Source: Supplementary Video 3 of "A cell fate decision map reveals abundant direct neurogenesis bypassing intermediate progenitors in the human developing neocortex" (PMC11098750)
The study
The authors film basal radial glial (bRG) cells, neural progenitors of the developing human neocortex, in slices of fetal cortex and of cerebral organoids grown from human iPS cells. After about 48 h of filming, slices are fixed and stained for SOX2 (radial glia), EOMES (intermediate progenitors) and NEUN (neurons), and filmed cells are matched to the stained images to assign each a fate.

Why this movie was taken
It is an example of the live half of this live/fixed method, following a bRG cell in an organoid slice. No drug treatment is mentioned. Single grey channel: GFP delivered by a retrovirus, filling scattered infected cells; it shows shape and position, not fate. Spinning-disk microscope, 20x objective; each frame is a maximum projection of an 80–100 µm stack. The printed clock runs from 17:15 to 46:15, read as h:min, so roughly 15 min per frame (inferred). Scale bar 20 µm. Organoid age and tissue orientation are not given for this movie.

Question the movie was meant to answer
What does the labelled progenitor do over the recording, and where are it and any progeny at the last time point, so that they can be matched to the fixed image?

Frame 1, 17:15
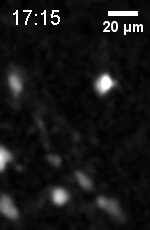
Basal radial glia are progenitors that have left the ventricular surface but still express radial glial genes such as SOX2. In other work on human cortex, they typically extend a long basal process, an apical one, or both. Before dividing, many move the soma rapidly along the process (mitotic somal translocation), round up, and split into daughters that may remain progenitors, become EOMES-positive intermediate progenitors or differentiate into neurons. Classical retroviruses integrate only in cells passing through mitosis, so the GFP cells here are probably cyclers or their recent descendants, and daughters should inherit the label. The film tests where a progenitor goes, whether it divides, and where its progeny end up for matching to the stained slice.

At 17:15 the infected cells are sparse enough to follow singly. Several have elongated somata, as expected of cells carrying processes or migrating, and a faint thin fibre runs through the tissue, though its owner is unclear. One very bright, compact cell, roughly 12 µm across, sits apart from the others with only a short protrusion, and another is round within the looser group. Rounding could mean mitosis, but also retracted or undetectably thin processes, or poor health. No division is visible yet, and neither fate nor the tracked bRG can be identified from GFP alone.

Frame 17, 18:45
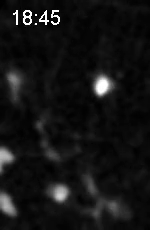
The labelled cells are reshaping their processes rather than dividing; none splits in these 90 min. The brightest cell remodels a short side protrusion, which ends in a small knob at 17:30, angles away at 18:00 and is almost gone by 18:45, leaving a smoother, ovoid soma that has shifted only a few micrometres. This probably reflects actin-driven retraction. It could precede mitotic rounding, but exploratory protrusions also come and go in interphase.

The round cell in the looser group stays round and nearly stationary throughout, which makes ordinary mitosis less likely, without excluding a slow or arrested one. Between it and the thin fibre, a small dim body lengthens until it is continuous with the fibre. It shifts only about as far as its neighbours drift (2–4 µm), so it is probably a thickened stretch of the fibre rather than a migrating soma. Nearby, branched processes appear between two elongated cells, suggesting active pathfinding, although the projection may overlay cells at different depths.

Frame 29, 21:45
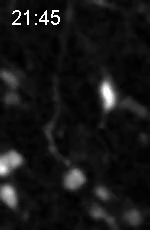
The formerly compact cell in the looser group begins to translocate toward the long fibre. It stays almost in place until 20:15, moving only as its neighbours drift, stretches toward the lower end of the fibre by 20:45, then its soma jumps about 8 µm that way by 21:15. At 21:45 it has paused and is broader and dimmer, with the fibre apparently joined to it. The fibre is therefore probably this cell's own process, whose orientation as basal or apical is unknown.

Such a short, fast advance along a process fits mitotic somal translocation, which in other work depends on the Rho effector ROCK and non-muscle myosin II (PMC6710321), but bRG cells also move their somata in interphase. The peak GFP falls while the cell's area grows and its total signal stays level, so the dimming probably reflects GFP spread through a widening soma. Mitosis remains unproven, since chromosomes are unlabelled and no daughters have appeared.

The brightest cell instead elongates and extends a thin trailing or leading process, arguing against imminent mitotic rounding there.

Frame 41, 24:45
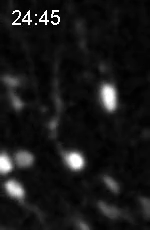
The cell on the long fibre keeps advancing along it without dividing. From 22:15 the soma is clearly continuous with the fibre, confirming it as the cell's own process. The soma creeps on in the same direction as before: its distance from the bend in the fibre falls from about 35 µm at 21:30 to 23 µm at 24:30, more than the small shift its neighbours share, with the quickest step between 23:45 and 24:15. The pause at 21:45 was therefore probably an interphase rest rather than mitosis.

The cell's GFP signal rises steadily from 22:30 and has nearly doubled by 24:45, while the brightest cell does not brighten overall. By then the soma is a compact ovoid that keeps a thickened, beaded process. This could be the approach to mitosis, since radial glia in other work keep a thinned fibre through division (PMC5290330), but movement in depth could also brighten it.

The brightest cell loses its lower process, lengthens until 23:15, then broadens into an ovoid. Two touching cells of unequal brightness drift apart; they were already distinct, so this isn't evidence of division.

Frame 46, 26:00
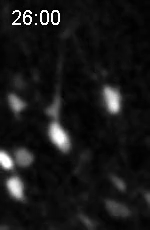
The cell on the long fibre now translocates its soma rapidly up its own process, in the direction it has been creeping for hours. The soma first stretches into the fibre while its rear stays put (25:00–25:15), then travels about 17 µm in 45 min, so that by 26:00 it lies nearly 20 µm, or one and a half soma diameters, beyond its 24:45 position, while its neighbours shift by only 1–2 µm. It ends spindle-shaped. The swelling ahead of it becomes briefly forked at 25:45, then a short side spur remains. In migrating neurons, such a dilation holds the centrosome and the nucleus follows; in human bRG cells, mitotic translocation instead depends on ROCK and non-muscle myosin II and occurs independently of centrosome movement (PMC6710321), so actomyosin contraction is the likelier motor here.

The speed and distance fit mitotic somal translocation, but interphase migration remains possible until the cell divides. No daughter is visible; a very faint streak behind could be a trailing process or another cell.

The brightest cell sprouts two short protrusions, then blunts, while a cell in the looser group loses its visible lower process.

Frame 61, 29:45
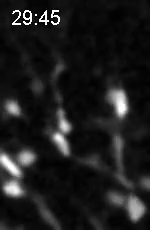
The cell on the long fibre divides, which identifies its rapid advance from 25:00 to 26:00 as mitotic somal translocation. The spindle-shaped soma rounds up by 26:15 and stays round at 26:30; by 26:45 two bright, round daughters touch, arranged roughly along the fibre's axis, so the cleavage plane lay across it. The fibre falls to background by 26:30 but is visible again by 27:15, so it probably thinned during mitosis rather than being rebuilt; radial glial fibres do this in other work, becoming nearly undetectable and then thickening in one daughter (PMC5290330). Fast regrowth is not excluded.

Both daughters leave the round state within about 30 min, consistent with cytoskeletal reassembly after mitosis. By 28:30 the upper one is wedge-shaped and continuous with the fibre, while its sister is spindle-shaped and linked to an opposite process whose swollen, growth-cone-like tip advances by 29:45. That process may incorporate the faint streak seen earlier. The sisters remain in contact; unequal fibre inheritance doesn't reveal their fates.

Elsewhere, another cell appears near the lower edge, perhaps migrating in behind the branched process now below the brightest cell, although ownership of that process is uncertain.

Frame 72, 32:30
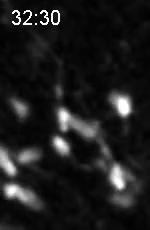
The two sisters reorganise separately after division, while a neighbouring cell migrates toward them. The upper daughter keeps the fibre, which becomes thin and fainter, and its soma narrows into a short rod. Its sister hardly moves, keeps a fading process toward the incoming cell, and becomes more compact by 32:30, when a gap separates the somata. Neither divides again, and the shapes do not reveal fate.

The branched process below the brightest cell now appears to belong to the cell I suspected of migrating in. That cell's soma probably enters the process by 30:15–30:45, trailing a dim body that may be its rear or another cell, then shortens and slows by 32:00. This fits saltatory migration, probably powered by actomyosin and microtubules.

Ahead of it, a swelling becomes bright, compact and nearly soma-sized by 30:45, then broadens by 32:30 until it abuts the upper daughter. It may be a dilation in the leading process, but a second cell lying over that process would look the same. The apparent contact could likewise be overlap in depth, or include an outgrowth from the daughter.

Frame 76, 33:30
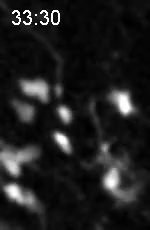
A separate cell slips past the sister pair; the swelling that lay ahead of the neighbour was probably this cell's soma rather than part of the neighbour. Between 32:30 and 32:45 the elongated body shifts across the upper daughter, emerges on its far side by 33:00, then slows. It is round by 33:15 and angular by 33:30, suggesting rapid actomyosin-driven squeezing followed by a pause. No division accompanies the rounding. Overlap at 32:45 leaves some doubt about identity, but a compact daughter still lies on the fibre afterwards, about 5 µm farther along it, while its sister has not moved. Whether the cells touched, and whether contact displaced the daughter, is unclear.

The neighbour's own process is now visible as a thin fibre. Its soma makes no forward progress, and by 33:30 the fibre has faded and appears shorter, with irregular branches at its base, consistent with a stall and process remodelling.

The upper daughter becomes more compact, leaving a gap below the beaded fibre. Its link may have thinned below detection or been lost; neither possibility establishes fate.

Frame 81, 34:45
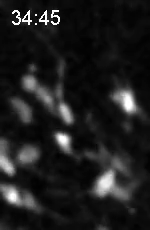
The upper daughter still keeps the inherited long fibre: its soma lengthens from 34:00 and by 34:30–34:45 tapers into a thickened stretch of fibre, so the gap at 33:30 was probably thinning below detection rather than loss. Its sister stays nearly in place but becomes wedge-shaped, with a thin process now visible toward the neighbour's branches. Both daughters are therefore still remodelling some eight hours after division, without dividing again or revealing fate.

The cell that slipped past them resumes stretching, becoming a long rod by 33:45–34:00, then a rounded end joined to a narrower body, with a small knob beyond. This could be cytoplasm or the nucleus moving into a leading dilation; two overlapping cells or division cannot be excluded.

The neighbour's stall continues: its long fibre fades while short branches persist, and its soma shifts slightly backward, probably reorienting. In the looser group, a dim cell separates from a brighter one and rounds; without daughters, this isn't evidence of mitosis.

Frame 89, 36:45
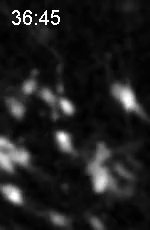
The neighbouring cell ends its stall by changing direction. It pushes a broad protrusion out sideways by 35:30, withdraws it between 36:00 and 36:30, and by 36:45 sends a thick, forked process back toward its earlier path. Such trial-and-withdrawal probably reflects competing actin-driven protrusions, one of which becomes dominant.

Neither daughter divides, but they move apart. The fibre-bearing one shortens and shifts about 4 µm up its beaded fibre, mostly in a step at 36:00, so it seems still to use the inherited process as a track. Its sister briefly stretches toward it at 35:30, then recoils to its place, and its thin process reaches the neighbour's branches until about 36:00. The two somata lie about 22 µm apart by 36:45.

The cell that slipped past them now appears as two bodies of similar brightness, separated by a gap at 36:45. Division or two overlapping cells are now likelier than one soma entering a dilation, though a thin bridge could be undetectable.

In the looser group, a dim cell leaves its bright companion: a swelling appears ahead along its process at 35:45, and the soma probably occupies it by 36:30, consistent with saltatory migration.

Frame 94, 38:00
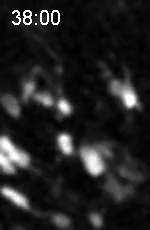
The neighbouring cell abandons its forked process and advances by a saltatory step toward the non-fibre-bearing sister. Its fork narrows by 37:00, while cytoplasm gathers into a broad swelling at its base by 37:15. The swelling becomes a wedge pointing toward the sister, and the bright rear bulb, probably containing the nucleus, stays joined to it by a neck until 37:45. By 38:00 a single compact soma replaces both, about a cell length ahead and close to the sister. This suggests a leading dilation followed by actomyosin- and microtubule-driven nuclear movement. The dim body behind does not follow, so it is probably another cell rather than the neighbour's rear.

The sister's thin process fades after 37:00 and its soma becomes more compact, while the fibre-bearing daughter keeps its beaded fibre. Neither divides.

The two bodies beyond them nearly touch again, and a thin process arches above; their origin remains unresolved. The brightest cell's tail shortens as its dimmer upper lobe becomes more distinct, either a dilation or an overlapping cell.

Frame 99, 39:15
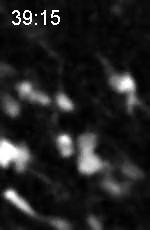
The neighbouring cell again sends out a leading process before its soma follows. A blunt protrusion rises from it at 38:15, tapers into a thin, faint process reaching past the non-fibre-bearing sister by 38:45–39:00, then is replaced by a broad swelling at 39:15. The soma stays almost in place, so this is probably the dilation phase seen before its last step, with actin-driven exploration followed by cytoplasmic filling. Nuclear advance has not yet occurred.

The fibre-bearing daughter takes another short step of about 4 µm along its fibre by 38:30, leaving the sisters about 27 µm apart. The other sister brightens at its end facing its sibling, and at 38:45 a thin process is visible there. It may be repolarising toward its sibling, although the process also lines up with a dim tail that hung from the nearer of the two bodies, so ownership is uncertain. Neither daughter divides.

The brightest cell rounds at 39:00, then its soma shifts up beside the dim lobe by 39:15, leaving a forked tail. This favours translocation into its own dilation, although an overlapping cell remains possible. Beyond the daughters, the two bodies look joined again, and the arching process above them fades; their relationship remains unresolved.

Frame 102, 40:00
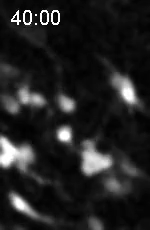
The non-fibre-bearing sister pulls in its rear and rounds up toward its sibling. At 39:15 its GFP is brightest at the sibling-facing end; by 39:45 a round soma trails a thin tail, and by 40:00 it is compact and bright with only a trace of tail. Actomyosin contraction of the rear probably drives this. It could be a short migratory step, but mitotic rounding is also possible about 13 h after birth. In other work human progenitor cycles are usually longer, and no daughters are visible. The other daughter keeps its fibre and stays put.

The neighbour doesn't follow its dilation, as I had expected: that swelling shrinks to a stub while a broad lobe grows on the side away from the sisters, again suggesting competing protrusions.

The brightest cell's soma slides back into its forked tail, leaving the dim lobe behind, so its upward shift at 39:15 was a transient excursion rather than completed translocation.

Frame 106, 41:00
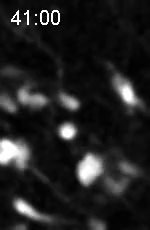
The neighbouring cell withdraws its competing protrusions and rounds up. Its stub proves to be the base of a long, thin process, clearest at 40:15 and reaching toward the brightest cell. That process fades by 40:30 and is gone by 40:45, while the lateral lobe is drawn into the soma, leaving a compact, brighter oval at 41:00. Loss of adhesion and cortical actomyosin tension probably drive this. Both mitotic rounding and a migratory pause fit, and earlier rounding episodes in this movie did not always lead to division.

The non-fibre-bearing sister loses its tail and stays round, bright and nearly stationary for the whole hour. It has been round longer than its mother, which went from spindle to two daughters within 45 min, so ordinary mitosis is becoming less likely, though a slow one isn't excluded. Quiescent retraction or early decline are alternatives, but it doesn't shrink or fragment.

The fibre-bearing daughter elongates away from its fibre, keeping it attached. No cell clearly divides.

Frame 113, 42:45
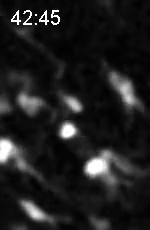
The neighbouring cell ends its rounding without dividing and repolarises away from the sisters, so its compact shape at 41:00 was a migratory pause rather than mitosis. It rounds further until 41:45, then by 42:15 pushes a stout process from its far side, and by 42:45 carries two arms there, while its soma has moved slightly the same way. Actin-driven outgrowth is probable, although dim cells seen there earlier may contribute to the arms.

The non-fibre-bearing sister is briefly oval at 42:15–42:30 but doesn't split; nearly three hours of compactness makes ordinary mitosis unlikely. Its sibling keeps its fibre.

In the looser group, the dim lobe beside the bright cell narrows into a long process, whose distal stretch swells by 42:15–42:30, then fades. This suggests cytoplasm entering a leading process, whichever cell owns it. Below, an elongated soma advances into its own tail.

Beyond the daughters, the two bodies now form one wedge, which weakens my case for division. The brightest cell's GFP evens out as it broadens, perhaps through shape or depth change.

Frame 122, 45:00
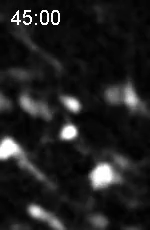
The brightest cell's dim upper lobe now behaves as a separate cell. It pulls away by 43:30, rounds up about two soma lengths off by 44:15, then lies back beside its partner at 44:45–45:00. The partner stays nearly in place with its tail. I therefore favour an overlapping cell over the dilation I considered. Its long presence and unequal GFP argue against new daughters, though the quick return leaves identity uncertain.

The neighbouring cell abandons its two arms and shifts about half a soma diameter farther from the sisters. A pointed protrusion appears beneath it at 43:15–43:45, then retracts, leaving a broad, bright soma. A dim patch remains where the arms were, so other cells probably contributed to them. Mitotic rounding is possible, but similar pauses have already failed to produce division.

The non-fibre-bearing sister is protrusive again, though its soma stays compact: a dim strand spans the gap to the neighbour from 43:00–43:15, with a small bud on the sister's side at 43:30, and persists to 45:00. Either cell could have extended it. The sister turns briefly oval at 44:45 but remains undivided, while its sibling stays put, its fibre fading near the soma.

In the looser group, the long process becomes continuous with the bright soma by 44:15, suggesting that cell owns it.

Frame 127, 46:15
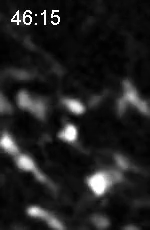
The recording ends with the two daughters still neighbours and undivided, about 19.5 h after their birth and about 18 µm apart. The non-fibre-bearing sister leaves its long compact phase: its soma broadens by 45:15–45:30, when the strand toward the neighbouring cell is continuous with it, and by 46:00–46:15 it forms a pointed protrusion on its opposite side while keeping a thin process toward the neighbour. This outgrowth argues against mitotic arrest or decline. Its sibling keeps the inherited fibre, faintly traceable again toward its soma. Only the SOX2, EOMES and NEUN staining can assign their fates.

In the looser group, the bright soma abruptly becomes two joined bodies along its process between 46:00 and 46:15. Soma contents moving into a leading dilation seem likeliest, because it was tapered rather than rounded beforehand, but division cannot be excluded without later frames.

The dim cell leaves the brightest one by 45:30, apparently as a stretched body toward the fibre-bearing daughter, while its partner becomes forked. The neighbouring cell narrows, shifts farther from the sisters and turns angular without dividing.

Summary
Basal radial glia use a long process as a track: before division the soma moves rapidly along it, in other work by ROCK- and non-muscle-myosin-II-dependent translocation that does not require centrosome movement (PMC6710321), then rounds up and splits. The cell followed here advanced along its fibre in one direction but in steps: a jump of about 8 µm (20:45–21:15), a slow creep (22:15–24:45), then nearly 20 µm, one and a half soma diameters (25:00–26:00). It was round at 26:15–26:30, its fibre thinned below detection, and by 26:45 it had become two touching round daughters, lying roughly along the fibre axis, so the last advance was mitotic somal translocation.

One daughter kept the fibre and moved in small steps along it until about 38:30, so the sisters' separation grew from 10–13 to 27 µm; the other's shift toward its sibling around 39:45 then closed it to about 20 µm. That sister grew an opposite process with a growth-cone-like tip by 29:45, later lost it, had a compact soma from about 40:00 to 45:00, and was linked to the neighbour's side by a thin strand from about 43:00. Neither daughter visibly divided in 19.5 h. Around them, other labelled cells migrated in a stop-and-go way, notably a neighbour that tried and withdrew several protrusions between 34:45 and 46:15.

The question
Largely answered. The progenitor translocates and divides once, between 26:00 and 26:45. At 46:15 its two daughters are about 18 µm apart, within roughly 25 µm of where they were born, part of which is shared tissue drift. The fibre-bearing one is a tilted oval; its sister is the nearer of the two to the neighbouring cell, with a thin process on that side and a pointed protrusion on the other. That is enough to look for them in the fixed slice.

The translocation (25:00–26:00), the division and the final positions are clear. Continuity is weaker at 32:45, when another cell crosses the fibre-bearing daughter in projection. GFP gives no SOX2, EOMES or NEUN status, so fate is unanswered, as is whether the fibre is basal or apical.

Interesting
1. The soma advanced stepwise along its fibre for about five hours before the final jump, always the same way. Slow interphase movement and the fast pre-mitotic step may use different motors, or may be one process that accelerates near mitosis. The stepwise, one-way advance is fairly sure; the mechanism is speculative. Test: film with a cell-cycle reporter and labelled centrosome, and inhibit myosin II or microtubules in each phase.

2. Fibre inheritance was unequal, and lasting: one daughter kept the fibre to the end and crept about 15 µm along it, while its sister grew and lost a short process and probably grew another. The fibre might bias fate or merely guide and anchor the cell. The difference in shape and movement is fairly sure; a link to fate is untested. Test: match many sister pairs to fate staining, and sever the fibre by laser.

3. The neighbour repeatedly replaced its protrusions, and only some were followed by its soma (37:15–38:00 yes; 39:15–40:00 no). Competing protrusions may set its direction, perhaps as in multipolar migrating neurons. The remodelling is fairly sure, though overlapping cells may contribute; its cell type is unknown. Test: film sparsely labelled cells in 3D with nuclear and centrosome markers, then stain for fate.

